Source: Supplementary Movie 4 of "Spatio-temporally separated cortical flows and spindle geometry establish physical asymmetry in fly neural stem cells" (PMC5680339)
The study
The authors film asymmetrically dividing neuroblasts (neural stem cells) of third-instar Drosophila larvae and ask how non-muscle Myosin II changes its position during mitosis and how this relates to the different sizes of the two daughter cells.

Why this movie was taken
It is one of the photoconversion experiments used to follow a chosen pool of Myosin. A wild-type neuroblast in an intact larval brain lobe expresses Sqh::mDendra2, the Myosin regulatory light chain fused to a photoconvertible protein. A patch on the lateral cortex was converted with 405 nm light in early anaphase. The file has one greyscale panel, which appears to show only the converted Myosin; the rest of the cell is not outlined, and the apical and basal sides are not labelled. Images were taken every 4.3 s after conversion; the printed clock (h:mm:ss.ms) runs from 0 to about 3 min 27 s. Scale bar 5 µm.

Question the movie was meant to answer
What happens over the following minutes to Myosin that was on the lateral cortex in early anaphase: where is it found, and does the marked patch change in position, shape or extent?

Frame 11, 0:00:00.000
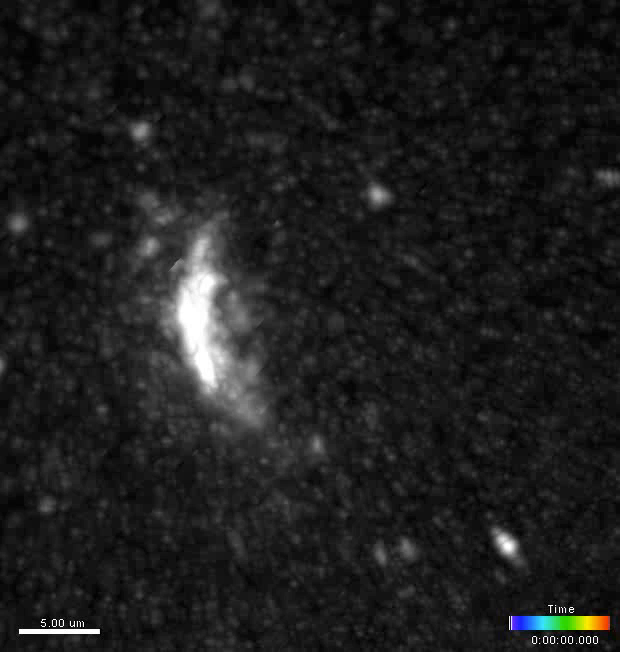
The neuroblast is dividing asymmetrically into a large apical cell that stays a stem cell and a small basal ganglion mother cell. Its shape is driven by non-muscle Myosin II, whose bipolar filaments pull on cortical actin; the regulatory light chain Sqh, tagged here with mDendra2, reports where the motor is. In fly neuroblasts, earlier work shows Myosin uniform around the cortex at anaphase onset, then lost from the apical pole first and the basal pole later, while it builds up at a basally shifted furrow [PMC10238489]. A loss of signal at one site and a gain at another could mean unbinding and fresh recruitment, or movement of the same molecules along the cortex. Photoconversion separates these, because only Myosin that was in the lateral patch in early anaphase is now visible.

At this moment that pool is still compact: a bowed band with an intense core about 7–8 µm long and dimmer tails. It follows a gentle curve of about 9 µm radius, flatter than a small sphere, as expected for one flank of a large neuroblast; the cell's interior presumably lies on the concave side. The weaker haze there may be converted Myosin in the cytoplasm or cortex curving through the depth of the image. No furrow indentation is evident in the band. The isolated spots elsewhere lie away from the band and probably don't belong to this pool.

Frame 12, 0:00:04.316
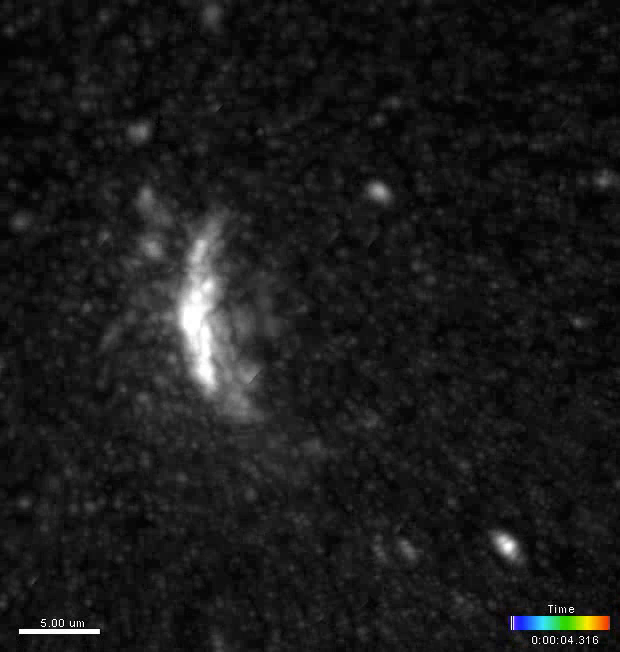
The lateral Myosin pool is still held on the cortex and has not visibly travelled. After 4.3 s the band keeps its position, its bowed shape and both ends. Freely diffusing Myosin would probably have spread across much of the cell in seconds, so most of this pool is likely bound to cortical actin, as assembled filaments are.

The band's intense core looks thinner and more uneven, resolving into a few strands and clumps. Some converted Sqh may be leaving the cortex, but the faint background fell by about a quarter over the whole field, far outside this cell too, so the fainter haze on the band's inner side can't be read as Myosin diluting through the cytoplasm. The core is also too bright for the display to show its full range, which hides part of any change there. The band still shows no inward kink, so there is no sign yet of furrowing here, nor of directed flow.

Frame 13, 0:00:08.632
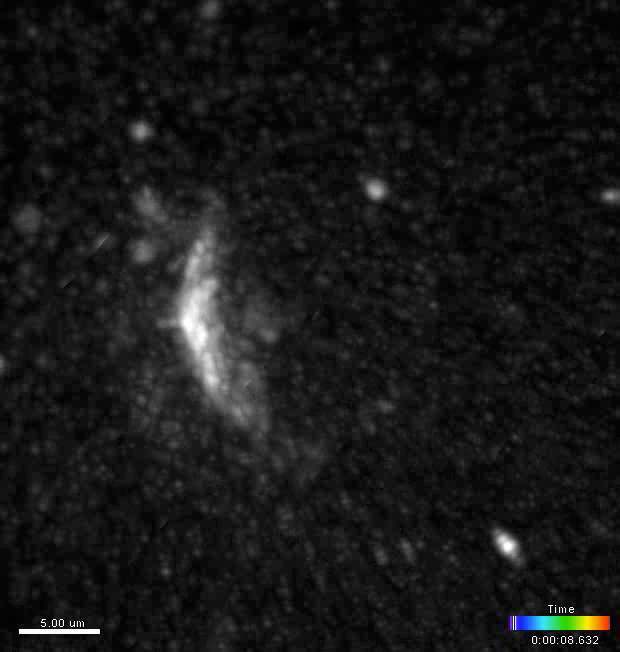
The lateral Myosin pool stays on the cortex but is less concentrated. The core of the band has dimmed for a second interval. Some converted Sqh has probably unbound, but the background of the whole field dims at a similar rate, so a field-wide fade such as bleaching could explain much of the loss; the steady brightest spot may not be Myosin and doesn't exclude this. A focus change is a weaker explanation, because the view appears to be a projection through the cell's depth.

The lower tail now joins the core more continuously and curves further round the cell, so the band looks longer and more evenly filled. This could be an early spread of Myosin along the cortex, but the middle of the band has barely moved, and a small change in the cortex's tilt would look similar. The band bends outward a little more sharply at its middle, the opposite of furrow ingression. A faint spur about 1 µm long points outward there, possibly a thin membrane protrusion, but it appears in only this frame.

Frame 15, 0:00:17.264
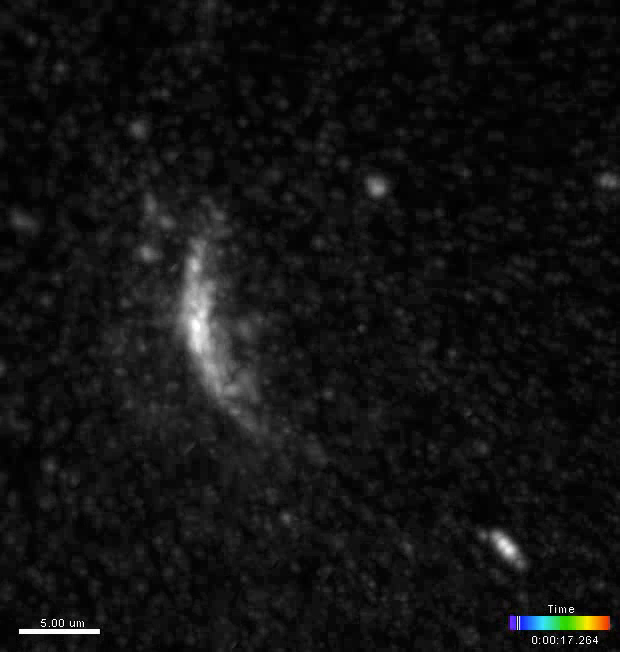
The neuroblast's lateral cortex seems to be flattening slightly while its marked Myosin stays bound. The sharp outward bend has relaxed: the middle of the band lies roughly 0.3–0.4 µm further in, and the upper arm has swung a little outward, so that part is now nearly straight. Flattening of a flank can precede furrowing, as the cell elongates in anaphase, but this shift is small, a slight drift or tilt could mimic it, and no indentation has formed. The outward spur shrank to a bump and then vanished, so it was at most transient.

The converted pool has dimmed further, by close to a fifth in the upper arm, the middle and the lower half alike. Such even loss gives no sign of Myosin gathering at one place. It fits unbinding along the whole patch, or a field-wide fade, since several isolated spots and the background have dimmed too. The intense core is therefore shorter mainly because less of it is bright. The lower tail has not extended further, which weakens the case for spreading.

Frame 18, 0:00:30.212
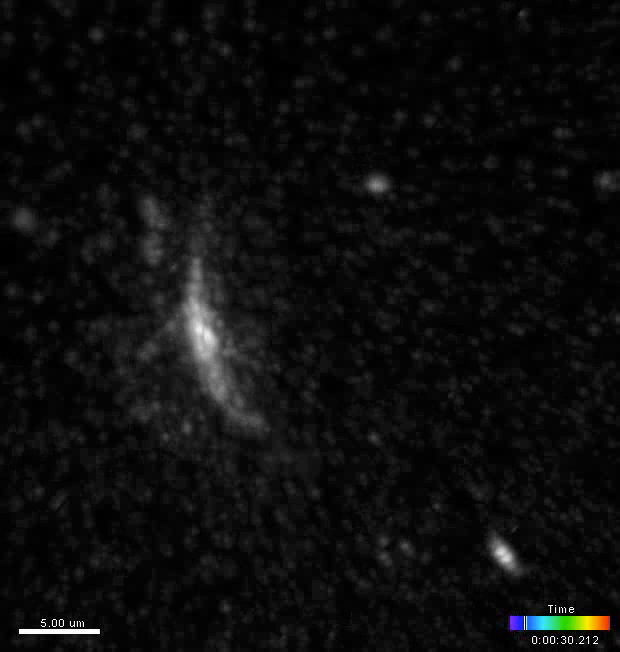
The lateral Myosin pool is now becoming shorter and losing signal more from its upper arm, while the middle stays strongest. The upper arm has lost about a third of its signal against a fifth in the middle and less below, and the brightest part lies about 0.7 µm further down the band. A short cortical flow toward the lower end could do this, at roughly 0.05 µm/s, but so could faster unbinding from the upper arm with no transport. The lower end has not advanced and nothing along the band has brightened, so I would not call it flow yet.

The middle of the flank has moved inward by only about 0.2 µm. The band is less curved than before, so the flattening continues, but it still bows outward and there is no furrow.

A faint line, about 3 µm long, now runs outward from the middle. I called the earlier spur transient; its return at about the same site suggests a persistent structure, possibly a protrusion or a boundary with neighbouring cells, seen intermittently.

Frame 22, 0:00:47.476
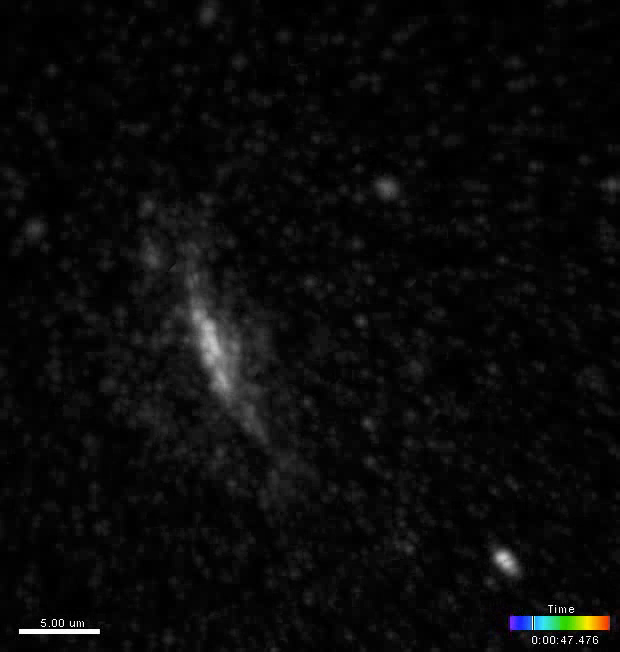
The neuroblast's marked flank has straightened, and its Myosin still stays on the cortex in a dimmer, more evenly filled strip. The lower end, which hooked inward around the cell, now continues almost in line with the middle. This is probably the flank flattening as the cell elongates in anaphase, though a tilt could also unbend it. The flank has not indented, so there is still no visible furrow.

The centre of the pool now sits about 1.2 µm further toward the lower end and inward. The isolated spots moved only 0.2–0.4 µm, in differing directions, so tissue drift accounts for a small part of this shift. The outer third of the band has lost about a third of its signal, whereas the lower half has kept nearly all of it. Cortical flow toward the lower end would do this, but nothing ahead of the peak has brightened, so faster unbinding from the upper arm still fits. A weak haze lies beyond the lower end, but it was already faintly there, so it isn't evidence of spreading. The outward line is gone again, so its identity remains open.

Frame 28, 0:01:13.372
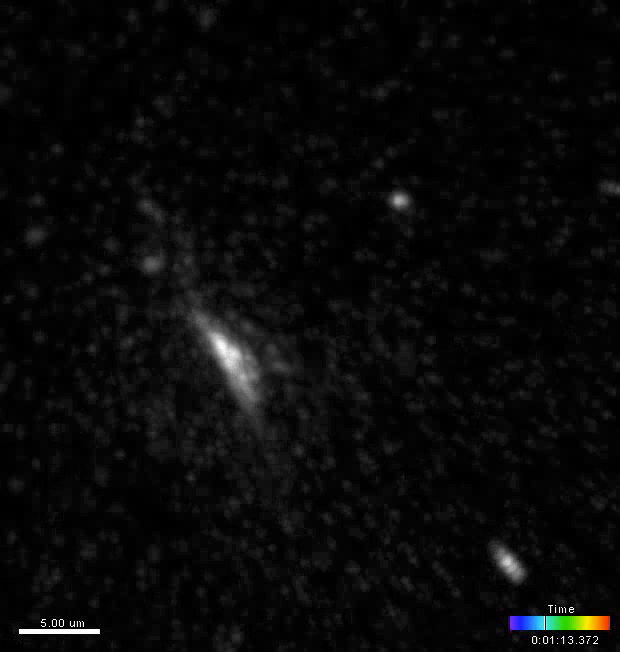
The lateral Myosin pool is now compacting and shifting along the cortex toward its lower end, while the flank it sits on moves inward. The upper arm is only a trace, the lower tail has faded, and the visible band has shortened from roughly 12 to 8–9 µm. The pool's total signal has fallen by less than a tenth, while its peak is about 15% brighter. Cortex about 1 µm ahead of the former peak has brightened by roughly a fifth or more as the trailing cortex lost up to half. Freshly recruited, unconverted Myosin would be invisible, so local brightening means that marked molecules have been drawn in, probably by cortical contraction. Loss from the upper arm alone can't do this, although no single clump can be tracked.

The middle has moved inward by about 1 µm, gradually, while the upper part stayed nearly in place. The brightest isolated spot moved only about 0.3 µm, so drift explains little of it. The outward bow is gone, and the core is thickened on its inner side, which fits the start of furrowing. A clear notch is still missing, and a tilted cortex could also look thicker.

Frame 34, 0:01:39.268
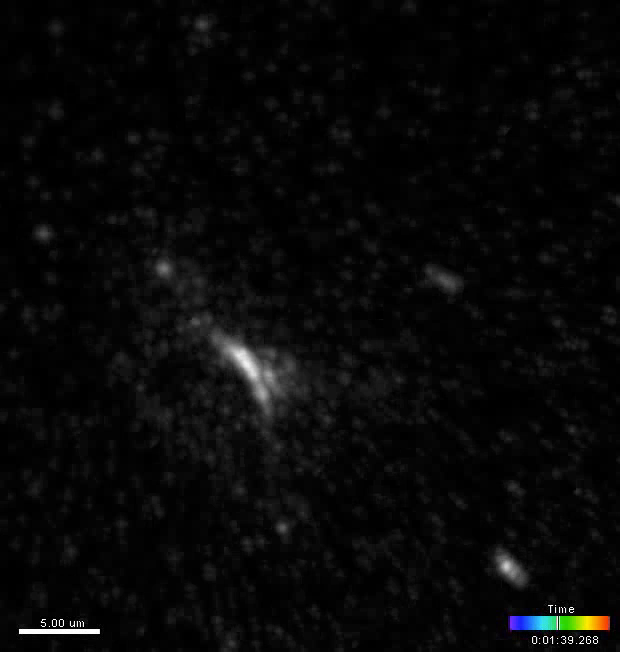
The lateral Myosin pool keeps moving along the cortex, and the flank carrying it is probably beginning to indent as the cytokinetic furrow. Its peak has advanced by a further 1–1.4 µm, the cortex it is reaching has gained signal, and the cortex it left has lost almost half. The total is unchanged, so marked filaments are being carried toward the furrow site rather than merely lost elsewhere. The bright stretch has shortened from about 9 to 6–7 µm, unevenly, as the ends fade.

The core has moved just over 1 µm further inward. The isolated spots beside the band and at the field's edge shifted 0.3–0.7 µm, so drift can't account for all of it. One spot on the far side of the presumed cell jumped nearly 6 µm; the others did not, so something local moved there. The shape is more telling: the band now curves toward the presumed cell interior, reversing its original bow. The bend came, relaxed and returned within the interval, so I treat it as an early or partly tilted furrow.

A fainter strand and haze lie 1–1.5 µm inside the main band. They may be Myosin on the ring curving through depth, or Sqh released into the cytoplasm.

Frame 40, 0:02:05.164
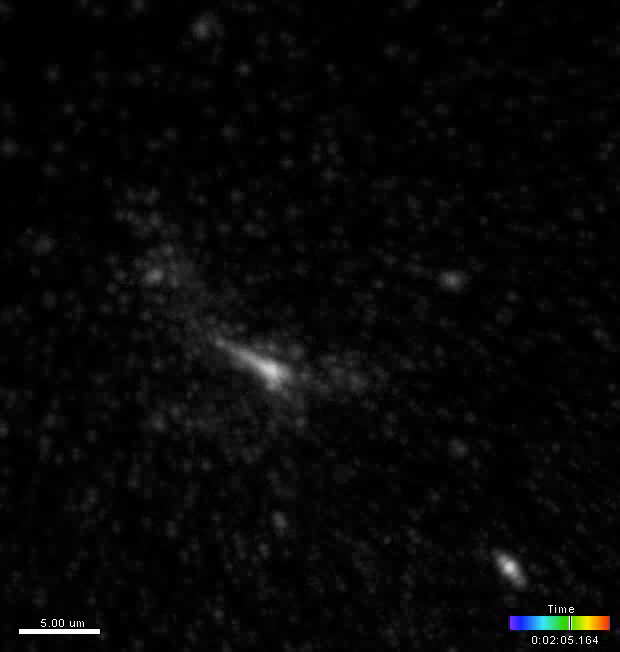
The neuroblast's cytokinetic furrow is probably now ingressing, carrying the marked Myosin inward at its tip. The outer end of the band has stayed nearly fixed while the rest has swung steadily inward. The brightest part now lies about 1.5 µm deeper, near the band's inner end, whereas the isolated spots shift far less and in different directions, so drift is a poor explanation. A faint second limb leaves the tip on the lower side, giving a wedge that fits the two daughters' cortices meeting at a furrow.

The bright stretch has shortened a little further, to about 5 µm, and its core is slightly dimmer. Marked filaments are therefore staying with the constricting cortex, but extra concentration is not evident here.

Converted Myosin has also appeared ahead of the tip. A weak strand grew from about 1:52 and peaked near 2:01; it now reaches about 5–6 µm beyond the tip in line with the presumed division plane, roughly four times above the signal beside it. Its place suggests marked Myosin carried round the ring and seen obliquely through depth. Unbound Sqh or Myosin near the spindle midzone could look similar, as the rest of the ring is unmarked.

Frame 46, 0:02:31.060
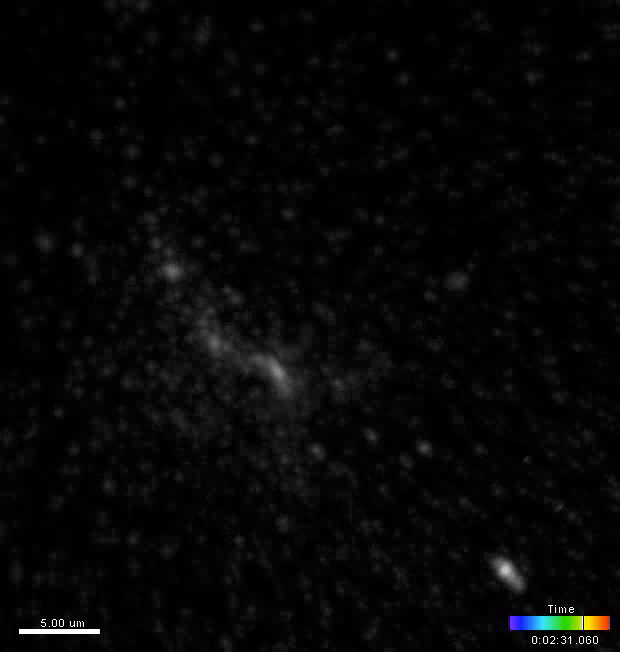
The marked Myosin is thinning out at the furrow tip, and the tip has almost stopped advancing. The tip has lost about two-fifths of its brightness, while its inner end has shifted by no more than about 0.5 µm. The brightest isolated spot has dimmed much less, so bleaching is an unlikely sole cause. Converted Sqh is probably leaving the tip as filaments disassemble. Unconverted Myosin is invisible, so this doesn't mean that the furrow as a whole is losing Myosin or has stopped contracting.

The pool is no longer compacting. Only about 3 µm is still bright, but this is the rest dimming: the faint outer limb has kept its signal as the tip faded, so the marked strip is becoming more even along its length. In neuroblasts, Myosin is known to flow back out of the ring onto both daughter cortices during ingression [PMC5569077]; here the outer limb has not gained signal, so such efflux isn't shown.

The wedge is better supported: a limb 2–3 µm long persists on the lower side of the tip, and the bright stretch now bends toward it. The inner strand has dimmed by more than a third but remains well above background, so some marked Myosin stays ahead of the tip.

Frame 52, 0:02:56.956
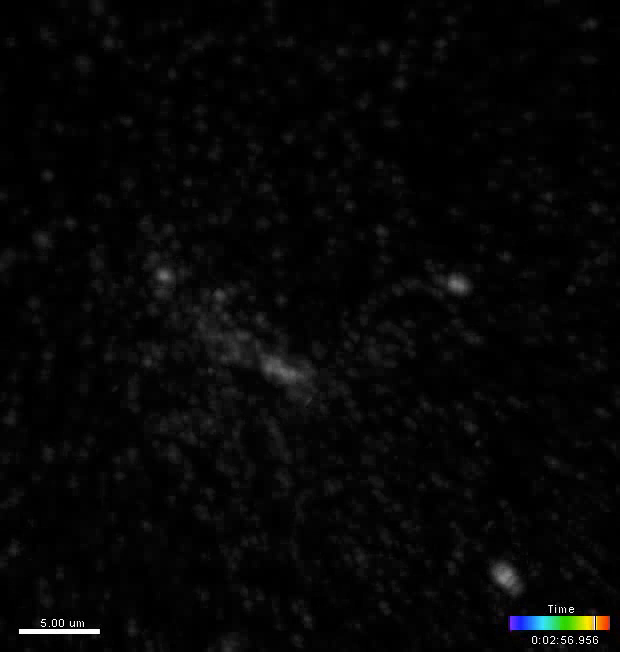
The furrow tip has stalled, and its marked Myosin is no longer clearly more concentrated than that further out. The tip stays within about 0.5 µm of its earlier position, with no net advance. Its sharp line has broken into a broader, grainy patch that joins the outer limb in an almost straight strip. A second patch nearly 4 µm out along that limb was as bright as the tip for several frames around 2:48, and briefly brighter, before the tip led again. Probably the original filaments are disassembling and losing converted Sqh, while some remain bound along the strip. Ingression may be nearly complete, but this view can't distinguish that from a pause, because Myosin recruited later is invisible.

The outer patch has come level because the tip dimmed; averaged over frames it has not brightened, so return of marked Myosin along the daughter cortex remains unshown. The isolated spots flicker up to about twofold without a lasting trend, so brightness in any one frame says little. The lower limb has faded to little above background, and the tip no longer bends toward it, so the wedge isn't strengthened.

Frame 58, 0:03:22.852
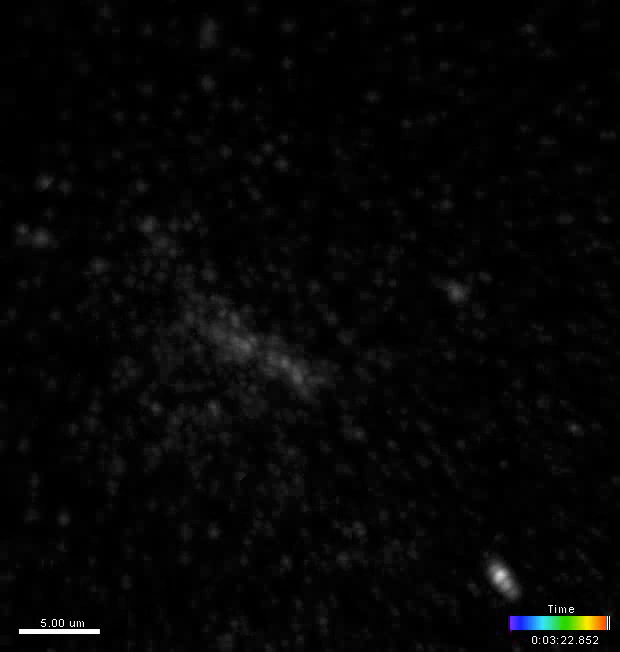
The marked Myosin now lies as a nearly even remnant along the probable furrow. The tip patch dims within about 10 s and stays weak, and the patch nearly 4 µm further out, which had already matched it briefly, is about as bright for most of the interval. Together they make a grainy strip 7–9 µm long. The inner end stays within the range of its earlier fluctuation, so ingression has not visibly resumed.

Probably converted Sqh is leaving the tip as its filaments turn over, while Myosin further out stays bound to the cortex. The outer patch fluctuates without a steady rise, so outward movement from the tip isn't shown. A straight strip would fit two daughter cortices lying side by side, though their outlines are unseen. A trace ahead of the tip still lies above background, the remnant of the inner strand.

Overall, the pool has moved along the flank and inward with the probable furrow, and partly survived there for over three minutes. It has sent only a weak strand across the division plane and has not shown a clear shift toward either daughter.

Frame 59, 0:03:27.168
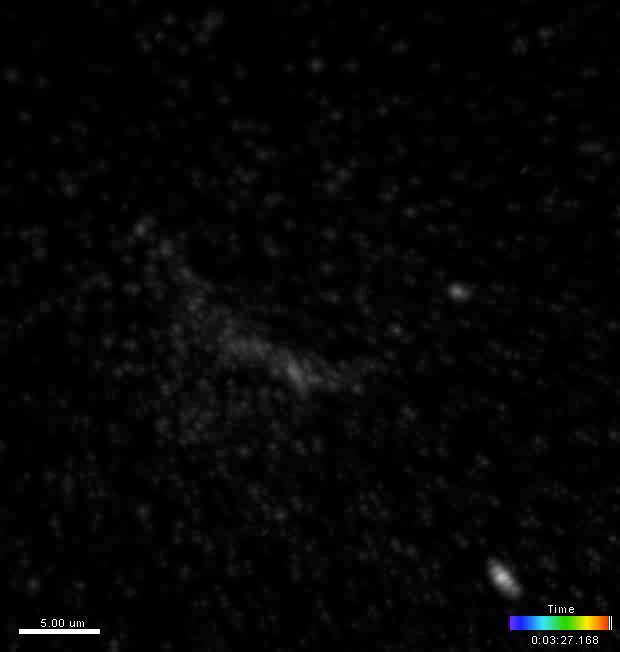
The marked Myosin pool has no new net movement in this last interval, and a remnant is still bound at the probable furrow tip. The tip patch stays in place to within about 0.3 µm, while the patch further out has dimmed, so the tip is again the brightest point; given the earlier flicker, this is not a lasting change. A faint trace reaches about 4 µm beyond the tip. It lies where the earlier strand ran and never quite vanished, so it is probably the same marked Myosin rather than new spreading, although it is brighter in this frame. The outer limb looks more continuous, but this is close to background.

Across the movie, converted Sqh stayed largely cortical, shifted along the flank and compacted as the flank moved inward, then faded at the furrow. This fits lateral Myosin being carried along the cortex into the furrow by contraction and then turning over, though bleaching may contribute to the fading. With the poles unlabelled, whether the pool ends nearer to one daughter remains unknown.

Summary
Non-muscle Myosin II assembles into filaments that pull on cortical actin, and this contraction drives cleavage of the neuroblast into unequal daughters. Only Myosin converted on one flank is visible, so later recruits are hidden. At 0:00 the pool was a bowed cortical band with a 7–8 µm core. It stayed cortical rather than dispersing, although it dimmed within 20 s, partly with a field-wide fade. By 0:30 the upper arm was fading fastest. From about 0:47 to 1:39 the flank straightened and moved inward, and the pool shifted along it toward its lower end; cortex ahead of the peak brightened while the total hardly fell. From about 1:39 to 2:05 the marked cortex bent inward, probably as the furrow, and a weak strand appeared beyond its tip. The tip then nearly stalled and faded, leaving a more even strip by about 2:48. A weak remnant persisted at 3:27. Filament turnover probably explains much of the loss, with bleaching contributing.

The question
Lateral Myosin from early anaphase mostly remains cortical and ends in the probable furrow. The patch changes position: its peak travels about 4 µm along the cortex by 2:10 after drift correction (about 0.035 µm/s), and 6–7 µm across the field as the flank also moves inward. It changes shape, from a bowed flank to a strip pointing inward. It changes extent: the width at half its peak falls from 7–8 to about 4 µm by 2:00, then widens to about 9 µm by 2:45 as the tip fades. It does not clearly spread to a pole. The gain of marked signal ahead of the peak shows transport, as reported for apico-basal Myosin flow in neuroblasts [PMC10331462]. Whether filaments slid along the cortex or the whole cortex was drawn in is unresolved, since outline and poles are unlabelled. In the paper's control, a laterally converted membrane marker, Gap43, lost its patch within about a minute and appeared over the rest of the cell, so staying confined is not a property of the membrane itself; that cell was isolated, however. One spot across the field moved nearly 6 µm between 1:13 and 1:39 while others barely moved, so this was local and not drift.

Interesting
First, from 1:52 a strand of converted Myosin reached 5–6 µm beyond the tip, peaked at 2:01 and faded slowly. It may be marked Myosin carried round the ring, so that one flank supplies more than its own part of the furrow. Its presence is fairly certain, its identity is not; imaging the unconverted ring in the same cell would test it.

Second, some converted Sqh lasted over three minutes, and in the paper's movie of apically converted Myosin a bright remnant lasted over ten. Turnover differs between myosins: in fission yeast rings Myo2 exchanges in about 19 s while Myp2 hardly does [PMC9618044]. A stable filament fraction, or local rebinding, could explain the retention. FRAP, a bleaching control and a phosphomimetic Sqh would help.

Third, the upper arm emptied first as the pool moved toward the lower end. If the upper arm is the apical side, this matches Myosin leaving the apical cortex earlier, as reported in neuroblasts. Confidence is low; repeating the conversion with an apical marker such as aPKC would test it.

